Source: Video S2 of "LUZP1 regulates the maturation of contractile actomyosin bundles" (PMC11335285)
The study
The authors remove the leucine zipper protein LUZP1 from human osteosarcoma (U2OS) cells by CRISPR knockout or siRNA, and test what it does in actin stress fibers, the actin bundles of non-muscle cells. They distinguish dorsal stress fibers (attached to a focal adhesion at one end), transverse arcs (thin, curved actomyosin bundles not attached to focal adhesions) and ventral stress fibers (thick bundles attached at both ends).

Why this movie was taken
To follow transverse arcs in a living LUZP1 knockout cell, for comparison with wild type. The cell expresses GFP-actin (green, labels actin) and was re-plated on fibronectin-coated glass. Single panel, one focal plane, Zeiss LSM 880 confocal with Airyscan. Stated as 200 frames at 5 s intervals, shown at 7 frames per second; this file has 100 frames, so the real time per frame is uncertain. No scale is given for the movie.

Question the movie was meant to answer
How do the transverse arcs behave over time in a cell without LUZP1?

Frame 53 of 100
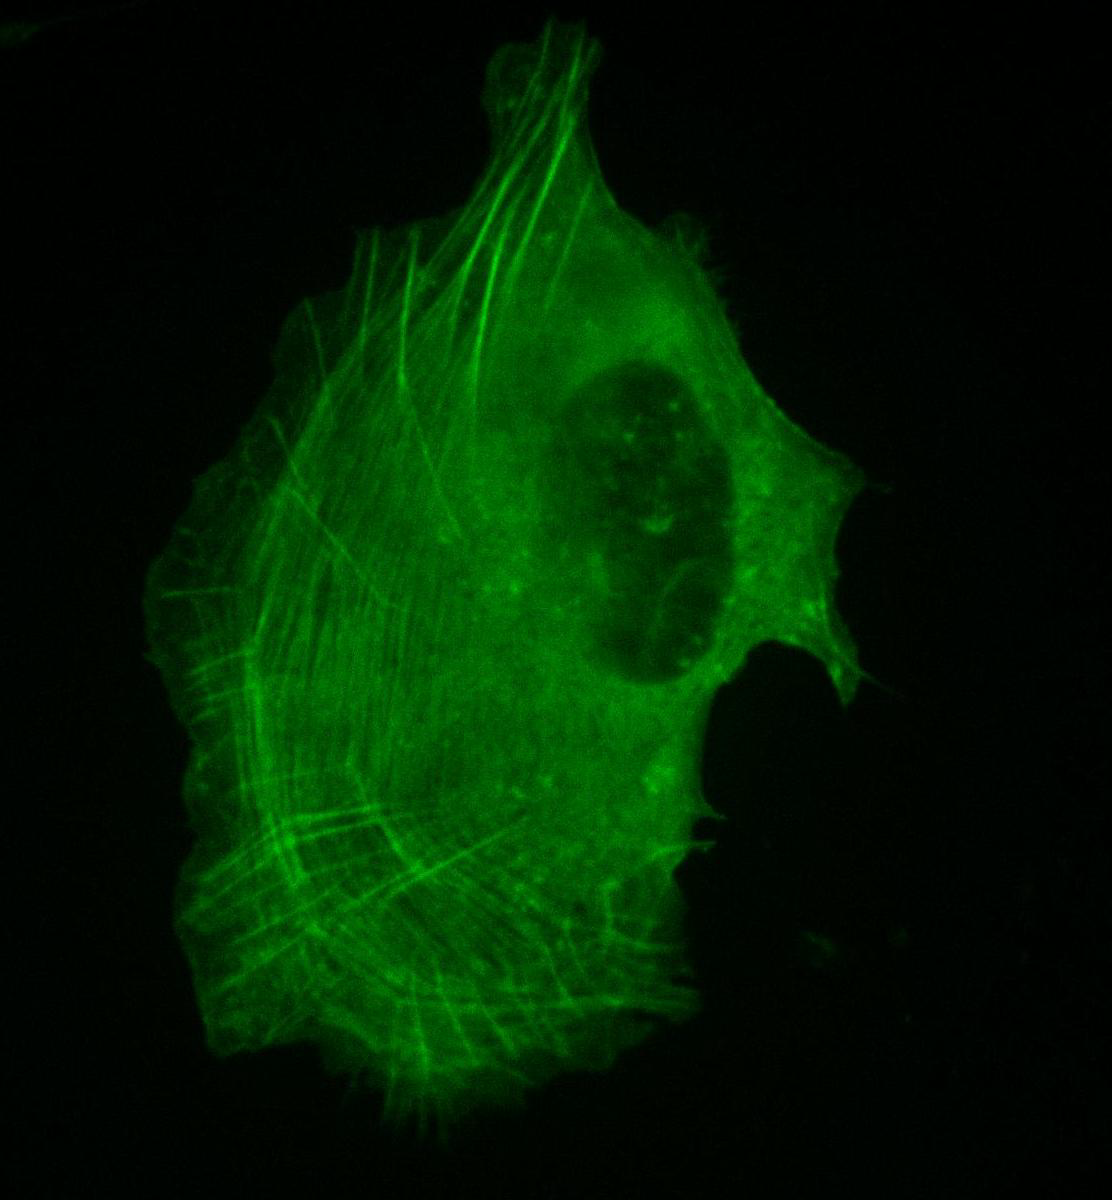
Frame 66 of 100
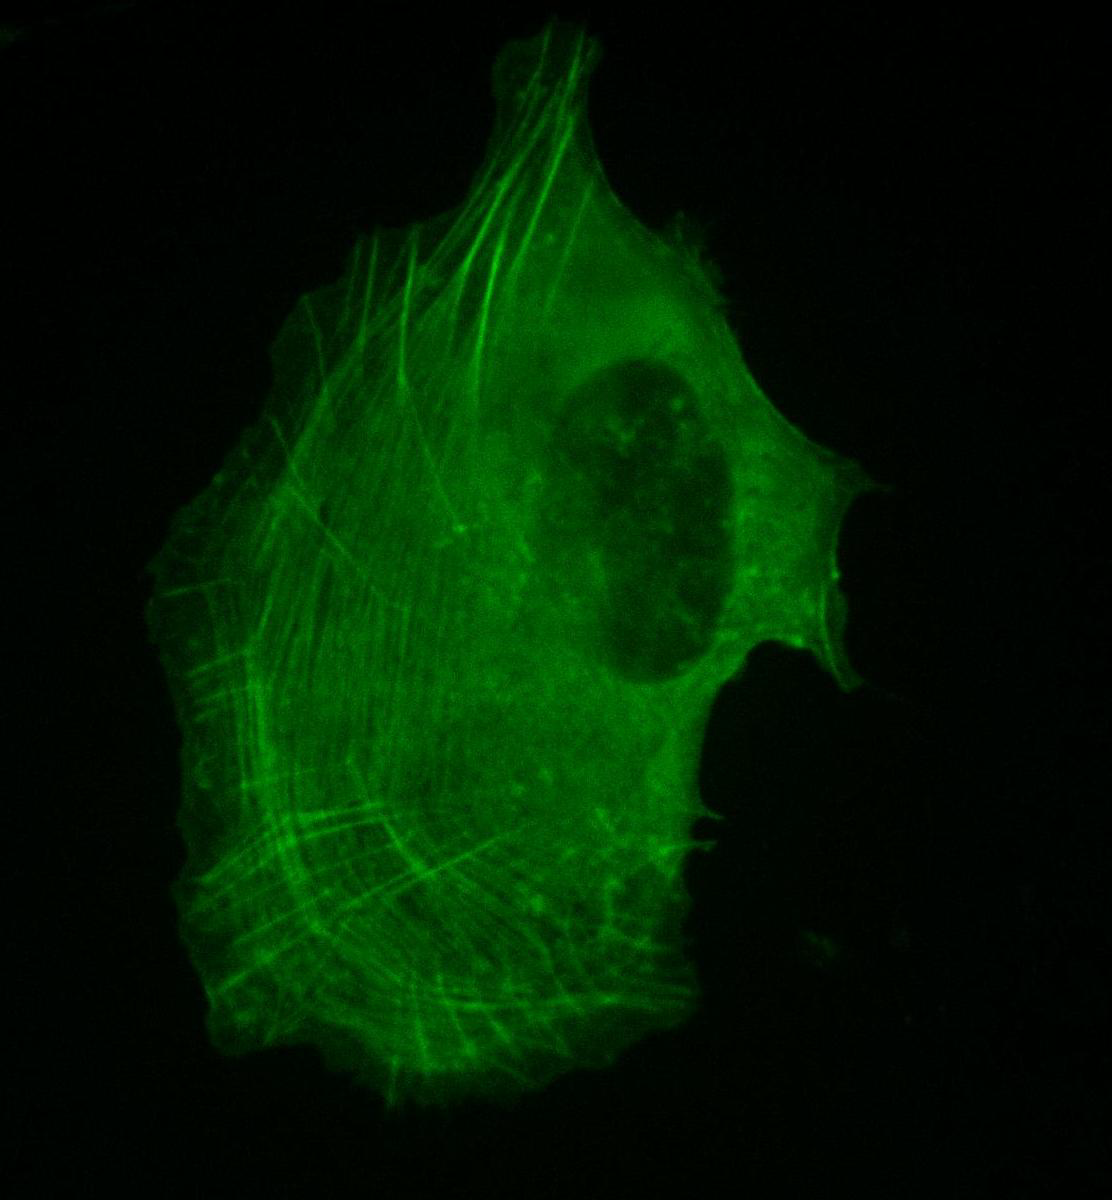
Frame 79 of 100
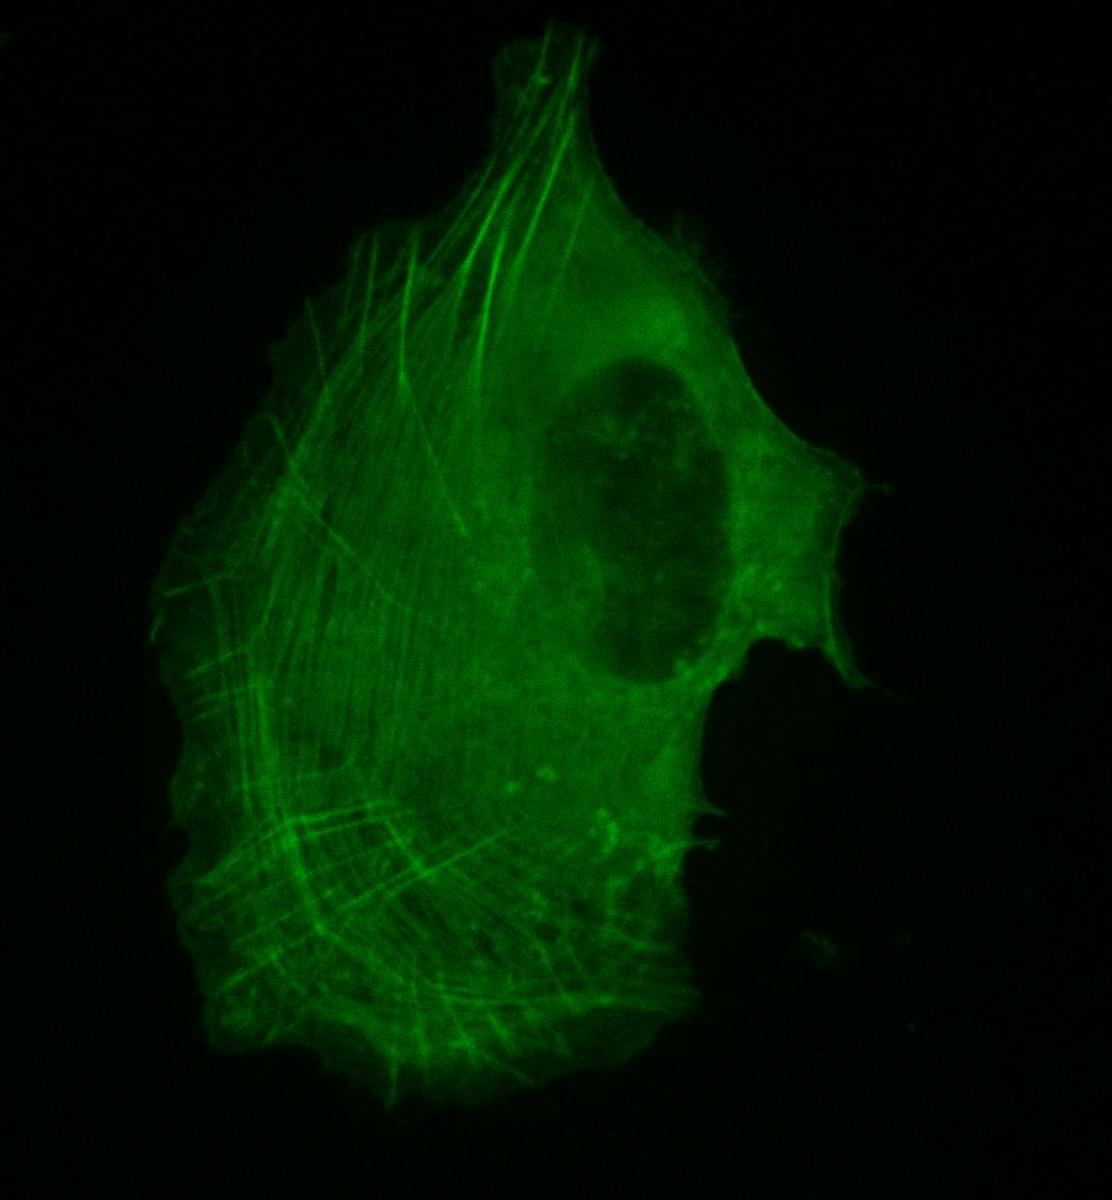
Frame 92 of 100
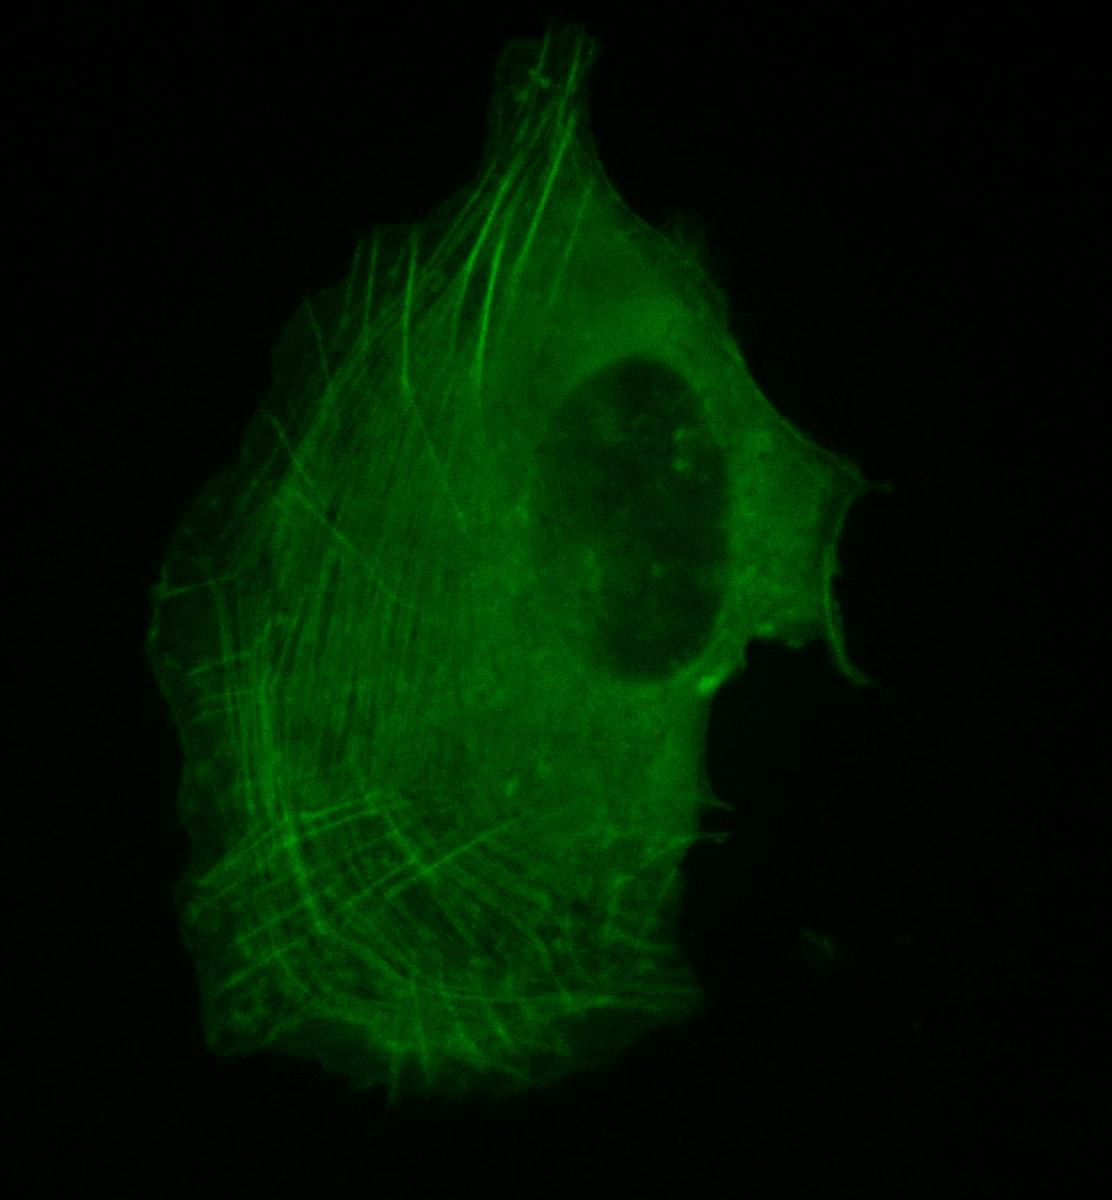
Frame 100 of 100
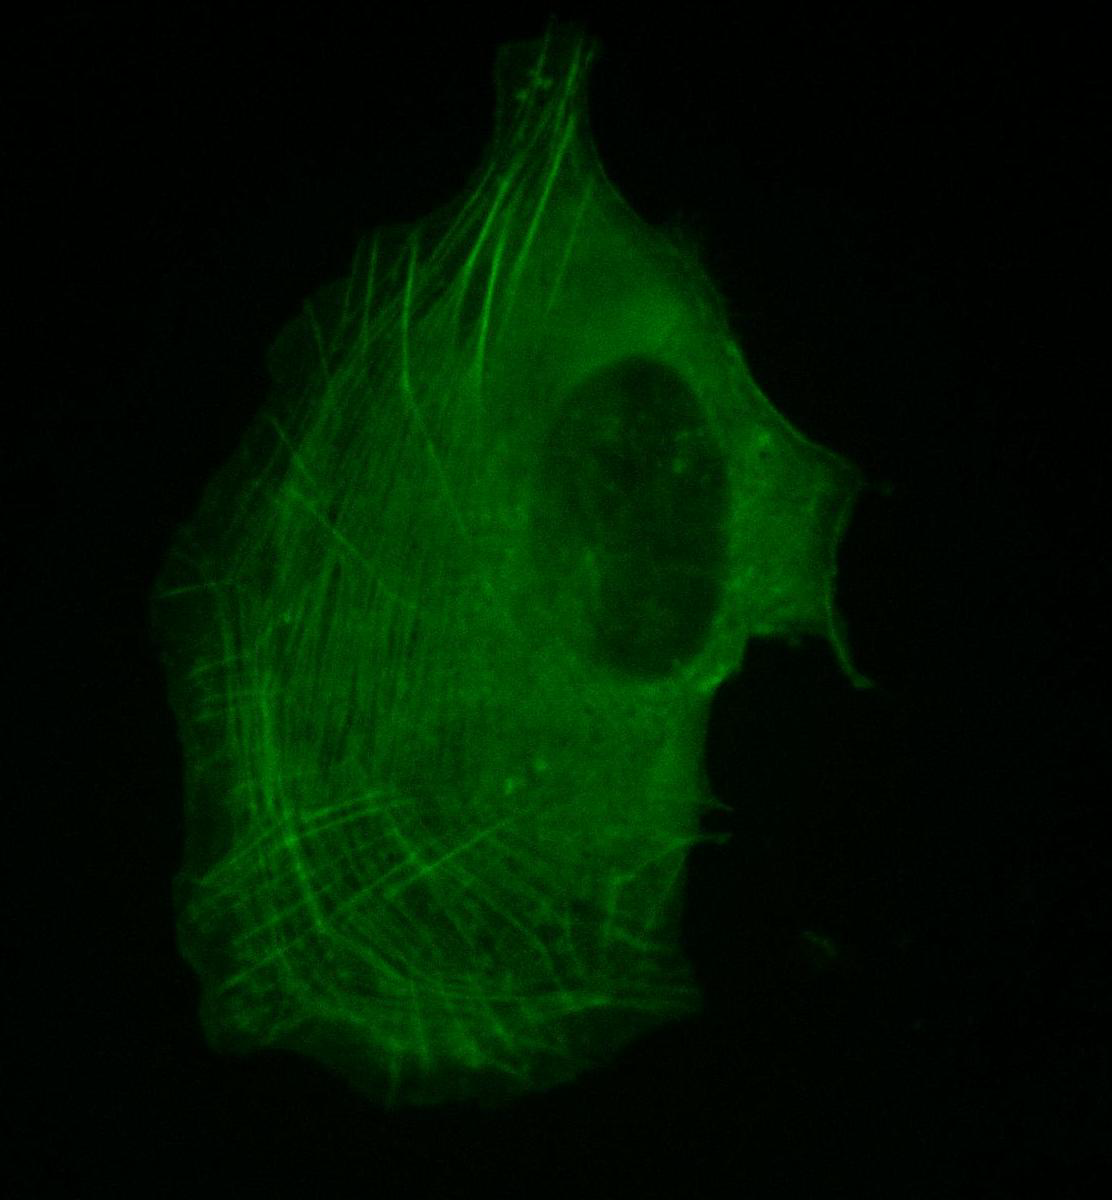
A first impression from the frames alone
An outer arc thins, parts and leaves a crooked hook at its dorsal attachment. The limb fades gradually from about frame 66, is discontinuous and crooked by frames 85-91, and remains as a short hook ending in a punctum to frame 100, without re-forming. A straight strand that becomes bent is expected if a tensed bundle fails, and slow thinning beforehand suggests it was weakened first. If this is the LUZP1 knockout, arc fragility, and not only poor bundling, could be part of the phenotype; one event cannot show that. Pure disassembly or a local focus change could imitate part of it.

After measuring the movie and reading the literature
A thinning actin arc parts beside its anchor
In one cell lacking LUZP1, one thin actin arc faded for several minutes, opened a gap of about 1.6 micrometres and left a bent stump, but whether it was pulled apart or dissolved, and whether the missing protein matters, was not tested.

This is one event in one LUZP1 knockout cell, against none clearly seen in one wild-type cell. The tests that would make it a phenotype, blinded counts in many cells with rescue, could not be run, and my automated counter failed on the known event.

The event itself is real. A thin outer arc runs upward from the inner end of a short dorsal fibre. From about frame 57 it loses actin relative to the cell, from 0.365 to 0.200 by frame 81, while the arc below keeps its contrast. A straight, faint strand remains at frame 84. By 86-87 a gap has opened, 1.6-2 µm at its widest, and by 88-93 the stub is a hook. Part of the gap later brightens, probably as the hook or a neighbour moves in, but no ridge re-forms. Bleaching and drift do not explain it. Fig. 4A identifies the cell, and montage matching gives about 10 s per frame, so fading lasts 4-5 min and the gap opens in about 30-60 s.

Was a tensed bundle pulled apart? Partly supported. The anchor fibre tip first drifts 3-4 px toward the limb, then swings about 0.6 µm back while its adhesion end stays fixed. That suits loss of a pulling strand. Several measurements go against a simple release: the swing is slow, starts before the visible gap, and neighbouring fibre tips share it; the far part of the upper fragment shows no step; and a generic change measure ranks the event only near the 95th percentile of random boxes. The lower arcs may have torn an already weak strand, or the strand may have dissolved. The hook may partly be a bridge to the next arc. Tension and weakening are inferred; no force, myosin or other plane was recorded.

The wild-type movie is not a clean negative. A thin bundle dwindles to a stub, and a junction shows an ambiguous spur.

The paper reports poor arc fusion, slow flow and low traction, not breakage; the break lies just above the Fig. 4A inset. The nearest known result is calponin-3 loss, which raises bundle breakage more than ten-fold in U2OS cells with GFP-actin. Permanent parting of unrepaired strain sites is also established in fibroblasts. What remains new is a single instance in a new genotype. Counting breaks in the authors' 18 wild-type and 25 knockout flow-measured cells would be the useful next step.

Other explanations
1. Disassembly without mechanical failure (about 25%). For: long fading, slow regional motion, no step in the upper fragment; a wild-type bundle dwindles to a stub. Against: the stub bends within a few frames, whereas the wild-type stub stays straight.

2. Local focus or height change (about 10%). For: one plane recorded; a dark patch widens beside the gap. Against: strands a few pixels away stay sharp.

3. Bleaching, drift or splicing (under 2%). Against: smooth frame differences, drift under 1 px, normalised contrast.

Compatible with a real break: the hook may partly be a bridge to the next arc (about 35%); its top runs right to that arc at frames 88-93. Light damage could have weakened the strand; mean intensity fell by about 47%, and this cannot be excluded.

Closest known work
Nearest: PMC6281606 (opened). Calponin-3 knockout or knockdown U2OS cells with GFP-actin: uncoordinated contractility and breakage of individual bundles, more than 10-fold above control in 30 min movies. Same: cell line, label, kind of event. Differs: gene; contractility rises there, whereas traction falls after LUZP1 loss. What is left as new is only one instance in a LUZP1 knockout cell.

PMC3749209 (opened): spontaneous strain sites in mouse fibroblasts thin and lengthen over 2-5 µm in under a minute; unrepaired ones retract permanently, four-fold more often without paxillin. Same: local thinning, then permanent loss. Differs: measured elongation and repair reporters, absent here.

PMC9561149 (opened): caldesmon knockout U2OS cells have slow arc flow, poor fusion and low traction; no arc breakage in the passages read.

PMC8049182 (opened): Luzp1-null fibroblasts have fewer stress fibres; no live breakage in the passages read.

PMC11118565 and PMC3711034 (not opened; abstracts seen in searches): repair at ruptured or damaged fibres.

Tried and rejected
Automated ridge-loss scan of both movies: hits were mostly cell edges and it missed the known event, so it counts for nothing. Frame-difference test against 300 random boxes: the event is near the 95th percentile, not an outlier. Upper-fragment step at the break: not seen far from the gap. Possible second knockout event, the link at the upper anchor fibre (frames 36-56): fades without an obvious bend, not counted. Link below the anchor: gradual fall from about 0.36 to 0.12, no step, not counted. Wild-type junction at frames 86-100: ambiguous spur or splay, not counted.

